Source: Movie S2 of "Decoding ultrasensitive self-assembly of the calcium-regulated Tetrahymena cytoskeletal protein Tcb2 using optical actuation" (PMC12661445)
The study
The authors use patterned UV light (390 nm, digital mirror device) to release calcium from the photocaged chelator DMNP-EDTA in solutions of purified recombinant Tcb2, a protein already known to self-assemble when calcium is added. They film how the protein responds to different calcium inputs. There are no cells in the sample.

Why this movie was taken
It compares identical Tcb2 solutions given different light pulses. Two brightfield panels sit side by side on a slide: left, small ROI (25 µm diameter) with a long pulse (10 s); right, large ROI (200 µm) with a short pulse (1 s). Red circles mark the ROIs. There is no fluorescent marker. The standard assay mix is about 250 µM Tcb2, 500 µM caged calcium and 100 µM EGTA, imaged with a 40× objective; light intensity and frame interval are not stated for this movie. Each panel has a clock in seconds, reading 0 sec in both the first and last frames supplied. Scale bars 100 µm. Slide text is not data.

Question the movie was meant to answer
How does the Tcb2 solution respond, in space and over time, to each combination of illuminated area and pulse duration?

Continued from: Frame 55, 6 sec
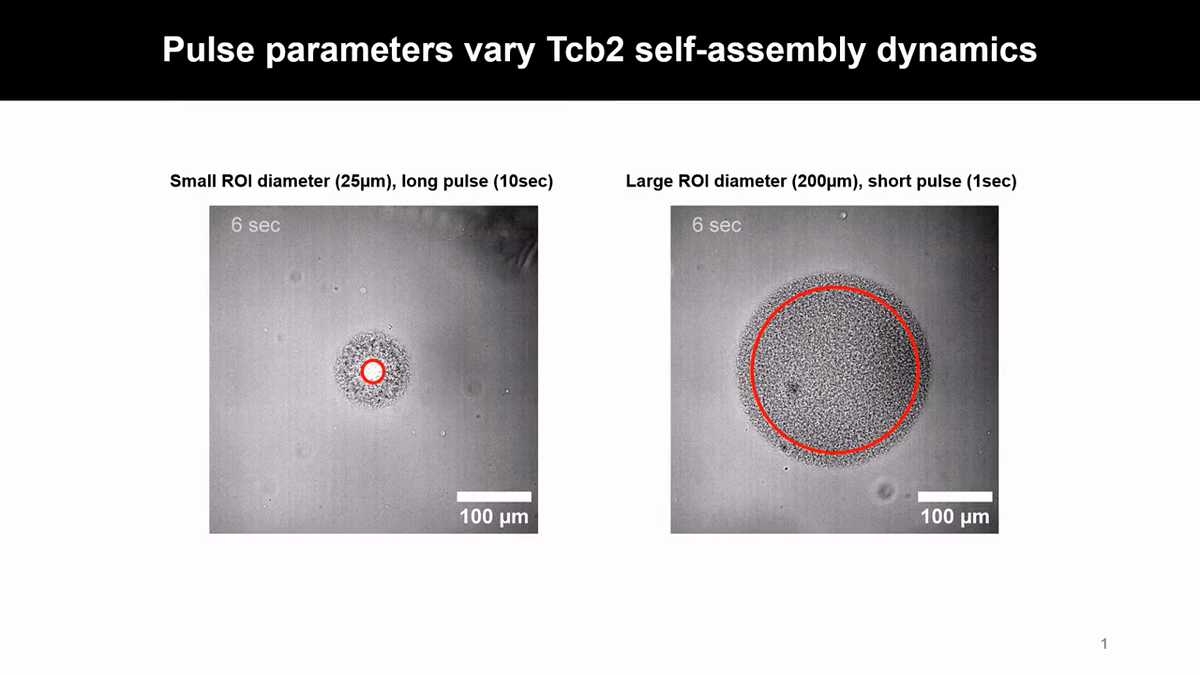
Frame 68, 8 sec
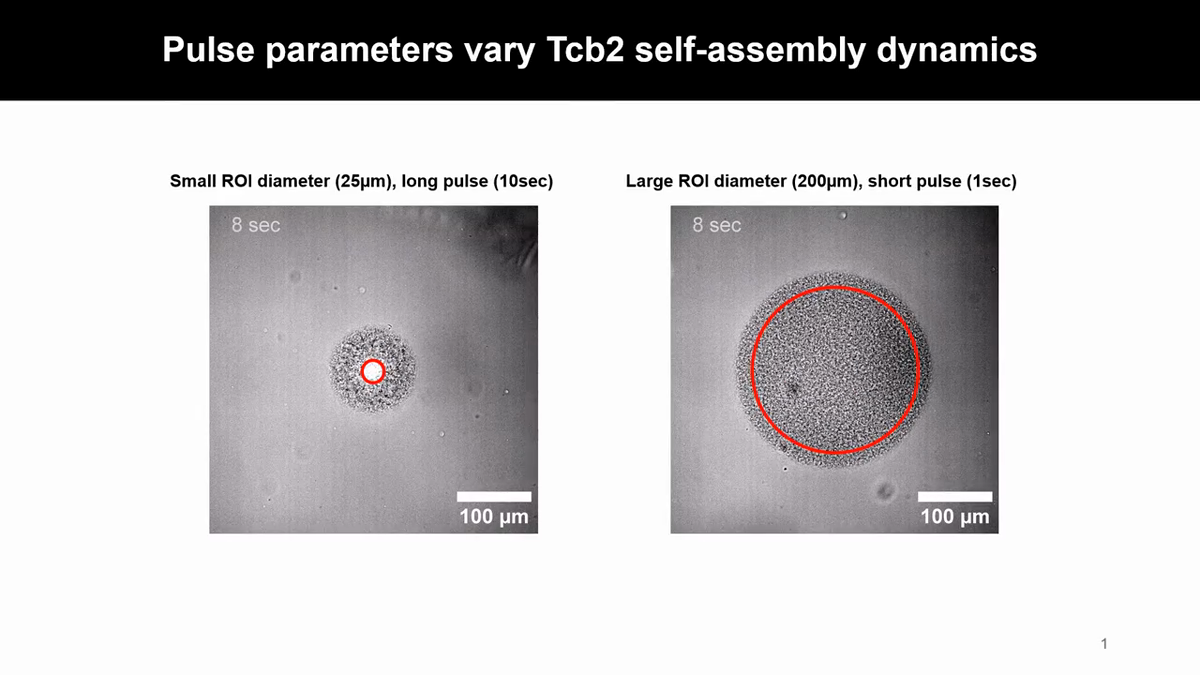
Tcb2 assembly is still spreading around the small target, with its front slowing gradually even though calcium release apparently continues. The assembly grew evenly from about 105 to 117 µm across, its edge advancing at roughly 4 µm/s compared with nearly 5 µm/s over the preceding interval and more than 6 µm/s before that. Steady slowing favours diffusion-limited spread over a constant front speed; under sustained uncaging elsewhere, the network radius grew about as the square root of time (PMC13035854). The centre remains saturated, so UV is probably still cleaving cage, but the calcium must supply an ever longer perimeter while fresh Tcb2, EGTA and intact cage bind it along the way. Local depletion of cage could also weaken the source.

Just inside the front, clumps continue to creep toward the source by a fraction of a micrometre, and the zone where they move has shifted outward with the front. Material nearest the spot has almost stopped, as expected if older network has already shortened and settled. The front has reached a speck that lay just ahead of it; the speck drifts slowly sideways with the fluid and is not pushed outward with the front, so the edge advances mainly by recruiting Tcb2 in place.

The wide assembly has effectively stopped expanding, with stable texture. Its calcium at the rim has probably fallen below threshold, while the Tcb2 already assembled neither visibly dissolves nor contracts.

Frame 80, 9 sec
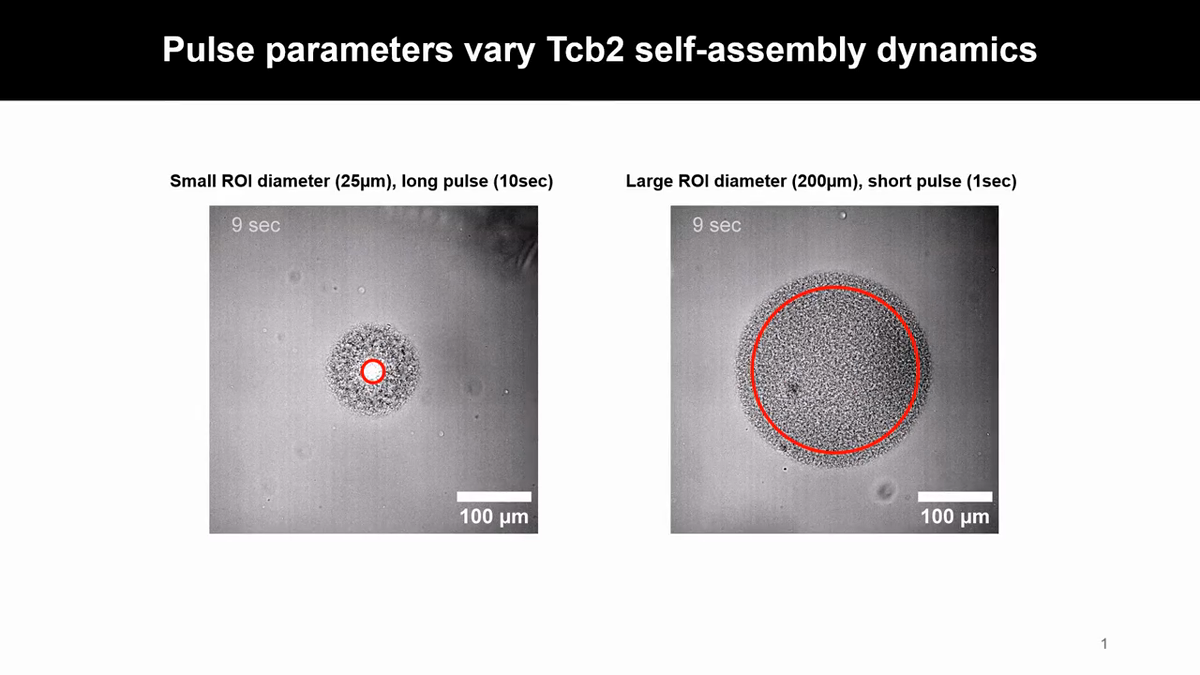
Tcb2 assembly is still being driven outward by the small calcium source. Its front has advanced another 4–5 µm on all sides, taking the assembly from about 117 to 127 µm across and adding nearly a fifth to its area. Its speed, now about 3 µm/s, continues the gradual slowing expected of diffusion-like spread. The centre remains saturated, so UV is probably still freeing calcium as the 10 s pulse nears its end.

The clumps just inside the front still shift slightly toward the source, so the youngest network is probably shortening as it binds calcium while the older interior holds still. The movement is only a few tenths of a micrometre here and does not stop the edge advancing. The speck the front had just reached is now being enclosed without being pushed outward, further evidence that soluble Tcb2 assembles in place as calcium arrives.

The wide assembly is unchanged in extent and texture. Its stored calcium probably no longer brings fresh Tcb2 at the rim above threshold, but is enough to keep existing material assembled over these seconds.

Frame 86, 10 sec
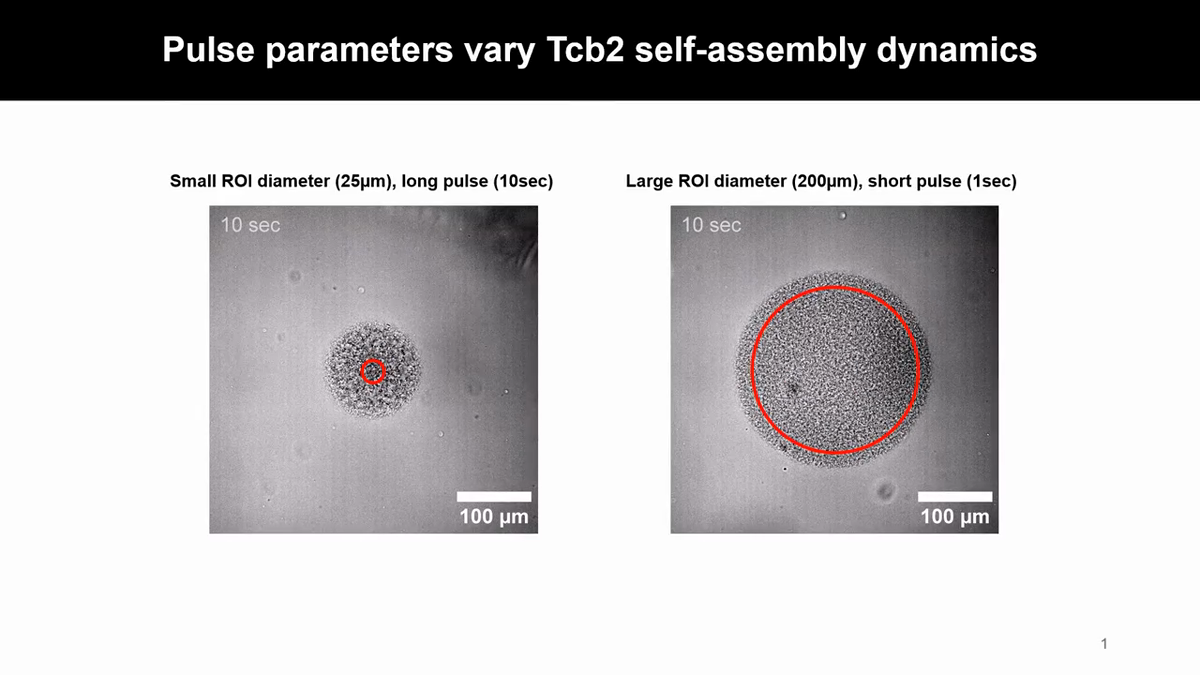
UV release of calcium has now ended at the small target: the saturated spot disappears abruptly while the clock reads 10 s, matching the labelled pulse. Tcb2 assembly is revealed inside the source, where coarse, dark-and-bright clumps run without a break into the surrounding ring. The centre is neither hollow nor cleared, so ten seconds of local UV and the highest expected calcium did not visibly prevent or dissolve assembly there. The inner ring also looks darker, largely because scattered pulse light is gone, so that is not evidence of sudden thickening.

The front advanced only about 2 µm, to roughly 130 µm across, almost all of it while the light was still on. Any further growth must now draw on calcium already freed, as in the wide assembly since 1 s, so the front should slow as that store spreads and is buffered.

The wide assembly is unchanged, and its grain remains finer than the small one's, perhaps because it received a smaller calcium dose per area.

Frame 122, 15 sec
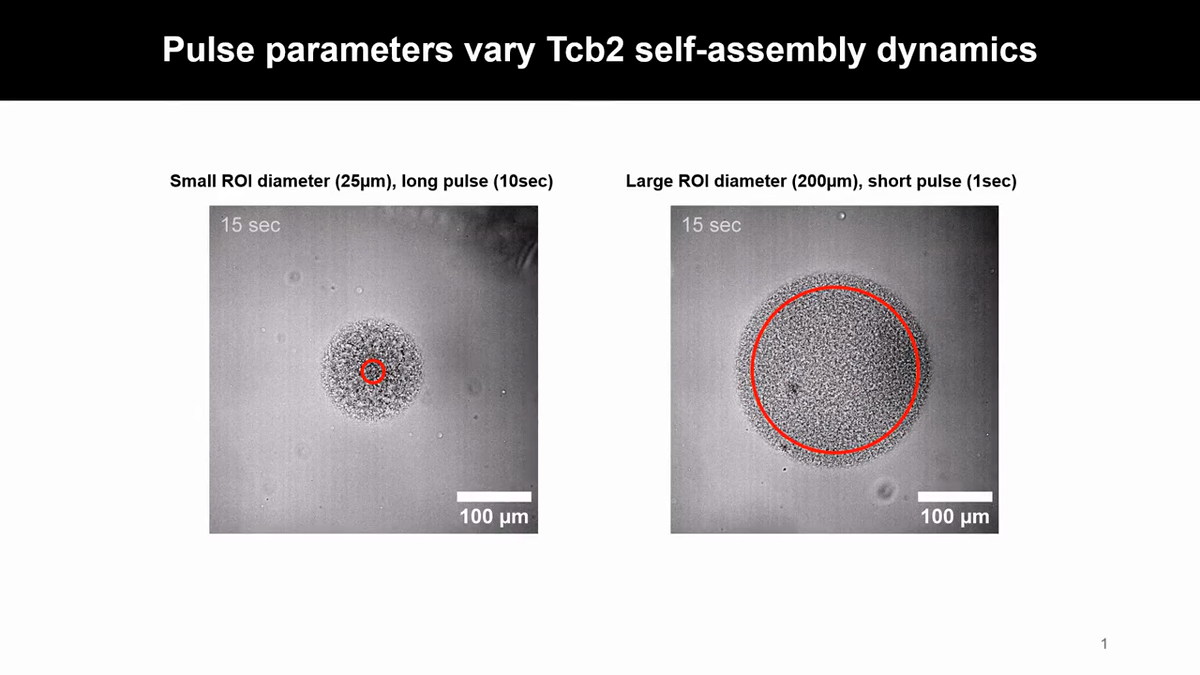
With its UV source off, the small Tcb2 assembly soon stops growing, as expected if its front now runs only on calcium already freed. It widens from about 130 to 140 µm within roughly 2 s of darkness and then holds. Diffusion scaling alone, with the same trend continuing to 15 s, would have taken it to nearly 160 µm. The shortfall fits a finite store thinning over a growing area while EGTA, intact cage and fresh Tcb2 bind it.

The slight inward creep of the clumps behind the front fades over the same seconds, so calcium-driven contraction probably ends when supply to the edge does. By 15 s the outer ring has already become a little paler than at its peak near 12 s, the first hint that material there is being lost. Tcb2 at the former source stays assembled as dense, coarse clumps.

The wide assembly keeps its extent and finer grain, but its narrow rim has also paled slightly while its interior has hardly changed. Both edges, where least calcium was delivered and unlit solution lies closest, seem to be the first places to weaken.

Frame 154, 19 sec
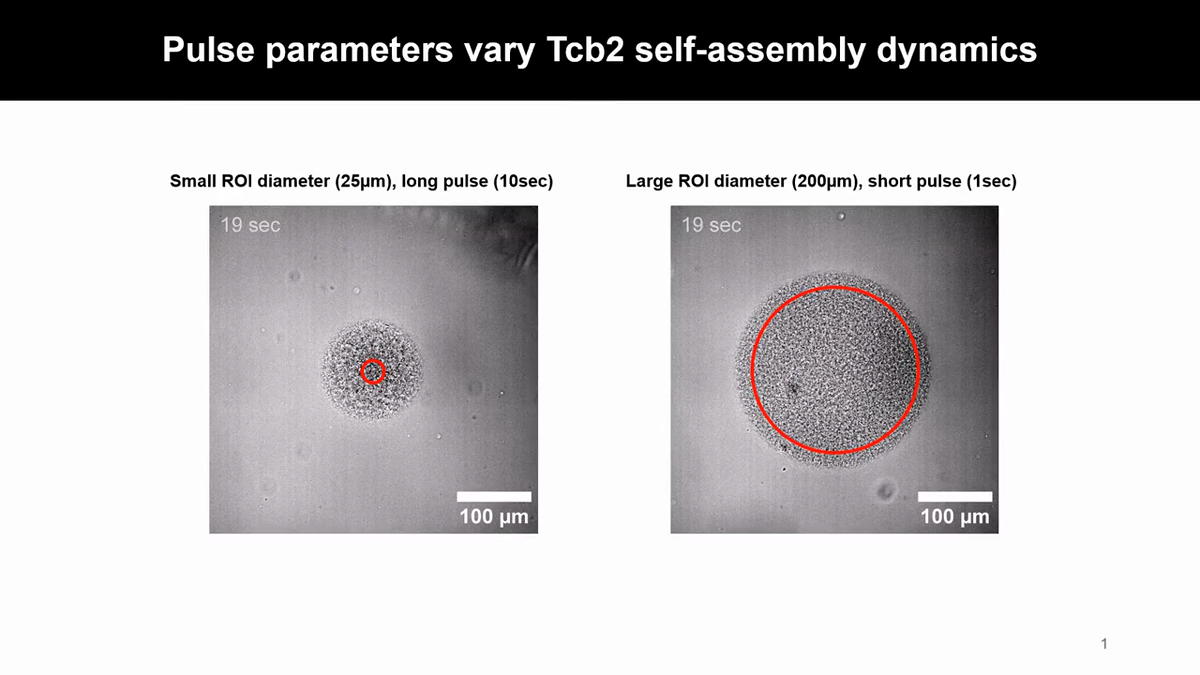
Tcb2 is now being lost from the outer part of the small assembly, while the edge no longer advances. Darkening in the outer ring is about a third below its peak, and the grain there is weaker, whereas the former source has lost only some 5%. The wide assembly shows the same order: its rim has paled by about a fifth and its interior hardly at all. A focus shift should not fade only the edges of both samples, so this is best read as slow disassembly from the outside in.

The probable cause is that calcium keeps spreading and being bound by EGTA and calcium-free cage until Tcb2 at the periphery, which received least, gives its ions up. In related experiments, calcium left the network and was recaptured by DMNP-EDTA after light-off; the network first relaxed outward and then slowly dissolved (PMC13035854). A faint relaxation may be visible here too: clumps in the inner half of the small assembly now creep outward, at less than 0.1 µm/s.

The small assembly stopped expanding within about 2 s of losing its light, which supports calcium supply, rather than a shortage of soluble Tcb2, as the limit on the front.

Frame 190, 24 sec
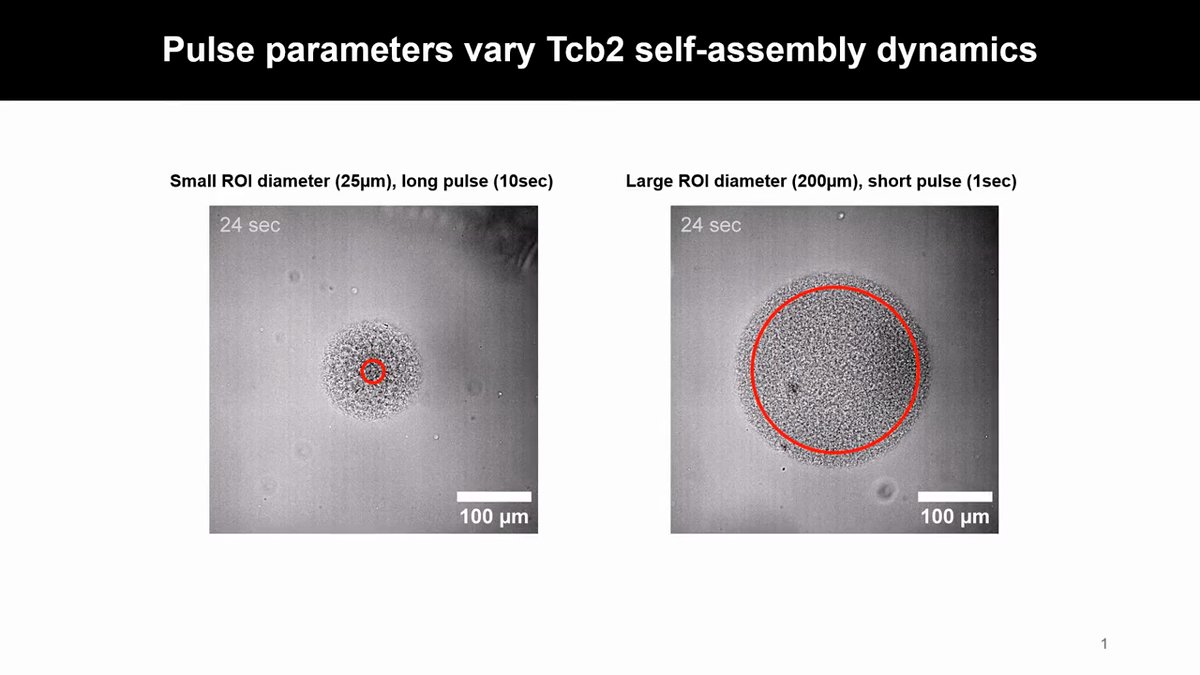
Tcb2 continues to leave the outer small assembly. The outer ring now darkens the solution only about half as much as at its peak, and its visible edge has drawn in by a micrometre or two as the last grain there fades. The former source has lost a little over a tenth and keeps its dense clumps. Free calcium is probably still leaking outward to EGTA and calcium-free cage, so that EF-hands at the periphery empty first and clumps there loosen.

The loss is not inward contraction: the inner clumps still creep very slightly outward while the rim fades in place. A focus change is unlikely to explain it, because the centre and the wide interior change much less.

The wide assembly keeps its interior grain more than 20 s after its pulse, but its rim has faded by about a third. Tcb2 deep inside the disc probably keeps its calcium longer because ions there have farther to travel to unlit solution.

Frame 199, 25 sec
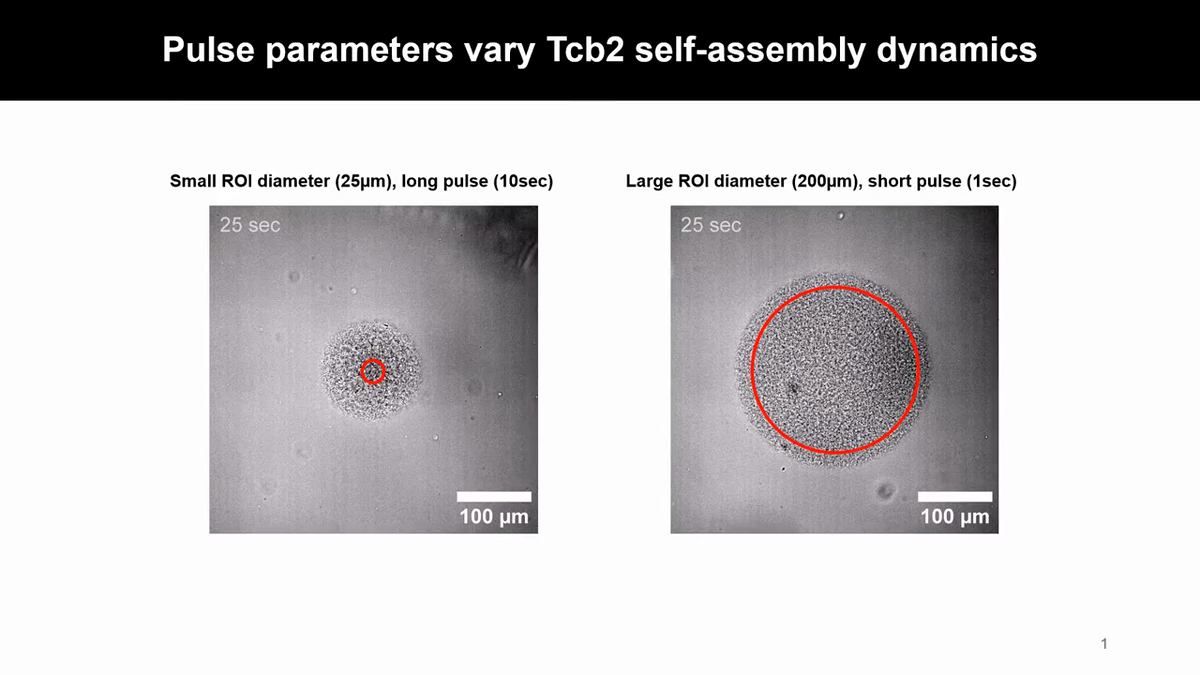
Tcb2 shows no measurable further change in either sample over this second. The fading of the small assembly's outer ring and of the wide rim proceeds over several seconds, so a step this short is not expected to reveal it and does not mean that loss has stopped. Dense clumps persist in and around the former source, and the wide interior keeps its fine grain.

About 15 s after the small source went dark and 24 s after the wide one did, most of both structures has outlasted calcium release. Tcb2 disassembly is therefore much slower than the assembly that filled the wide disc within about a second, either because calcium leaves its EF-hands only as buffers and diffusion remove it, or because the assembled contacts are slow to come apart. In related work, calcium was inferred to unbind quickly and Tcb2–Tcb2 contacts slowly (PMC13035854). Brightfield cannot show which limits the loss here.

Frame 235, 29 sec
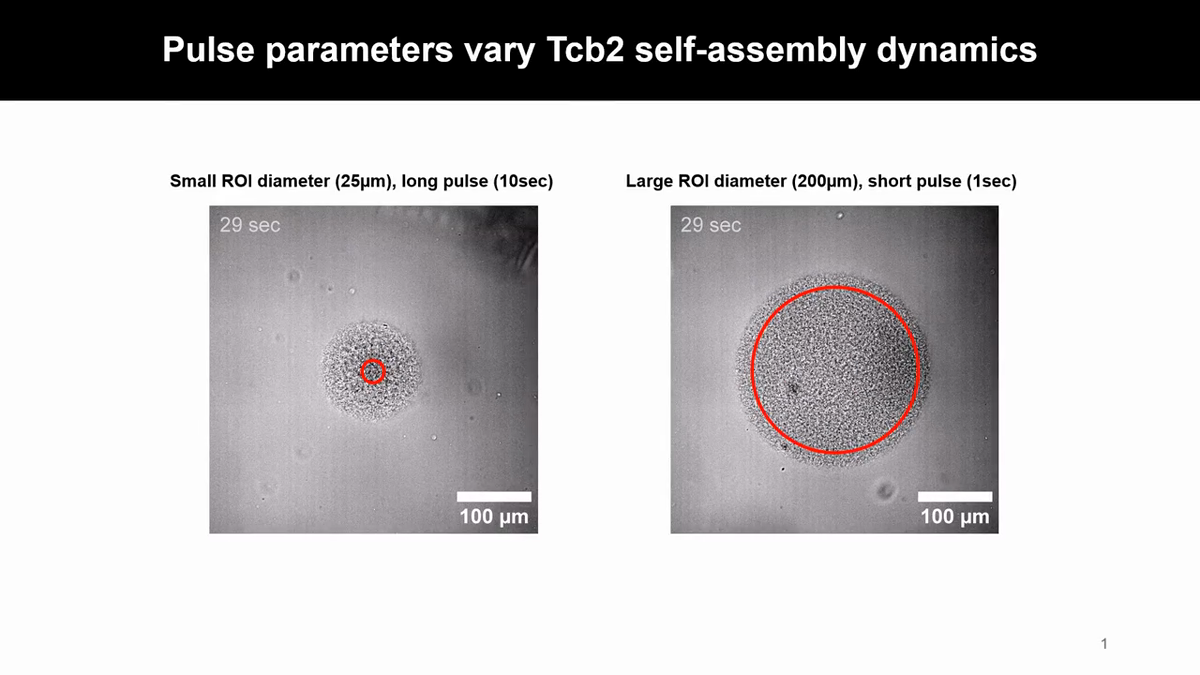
Tcb2 loss continues slowly at the edges of both assemblies over these 4 s. The small assembly's outer ring now darkens the solution by well under half of its peak, and its visible edge has drawn in slightly. Its former source has lost about a fifth since its light went off and keeps its coarse clumps, so the structure is thinning from the outside in rather than breaking up evenly.

At a guessed buffered diffusion coefficient near 100 µm²/s, mobile calcium would cross the small assembly's 70 µm radius in roughly 10 s. Much of the free ion has therefore probably thinned out by now. Loss that trails this by many seconds fits calcium held by Tcb2's EF-hands, or contacts that come apart slowly after the ion has gone. These frames cannot tell which.

The wide rim has lost nearly half its darkening 28 s after its pulse, yet the interior keeps most of its own and its grain has not moved. The short pulse has thus left the more durable core, probably because its area is large rather than because its Tcb2 is bound more tightly.

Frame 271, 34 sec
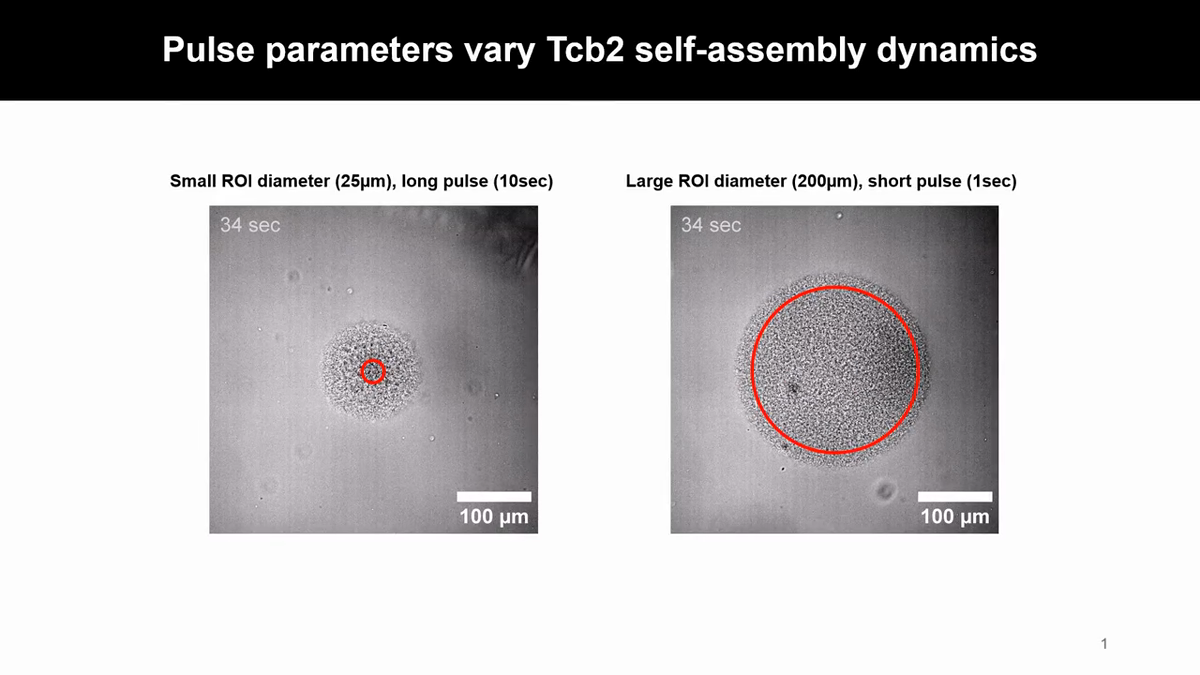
Tcb2 at the periphery of the small assembly is now mostly gone or loosened: the outer ring keeps only about a third of its peak darkening 24 s after the source went dark. Dark clumps persist at the former source, which has lost roughly a quarter. This gradient fits Tcb2 losing calcium first where the least was delivered and where EGTA and calcium-free cage in the unlit solution lie closest. Its visible edge has drawn in by only a few micrometres since growth stopped, so the outer zone is thinning in place more than shrinking.

The wide assembly follows the same pattern more slowly. Its rim is down to about half its peak darkening, while the interior has lost only about a sixth and still shows even, fine grain. Distance to unlit solution therefore seems to set where Tcb2 lets go first.

Neither sample contracts at this stage; the inner clumps of the small assembly shift, if anything, slightly outward.

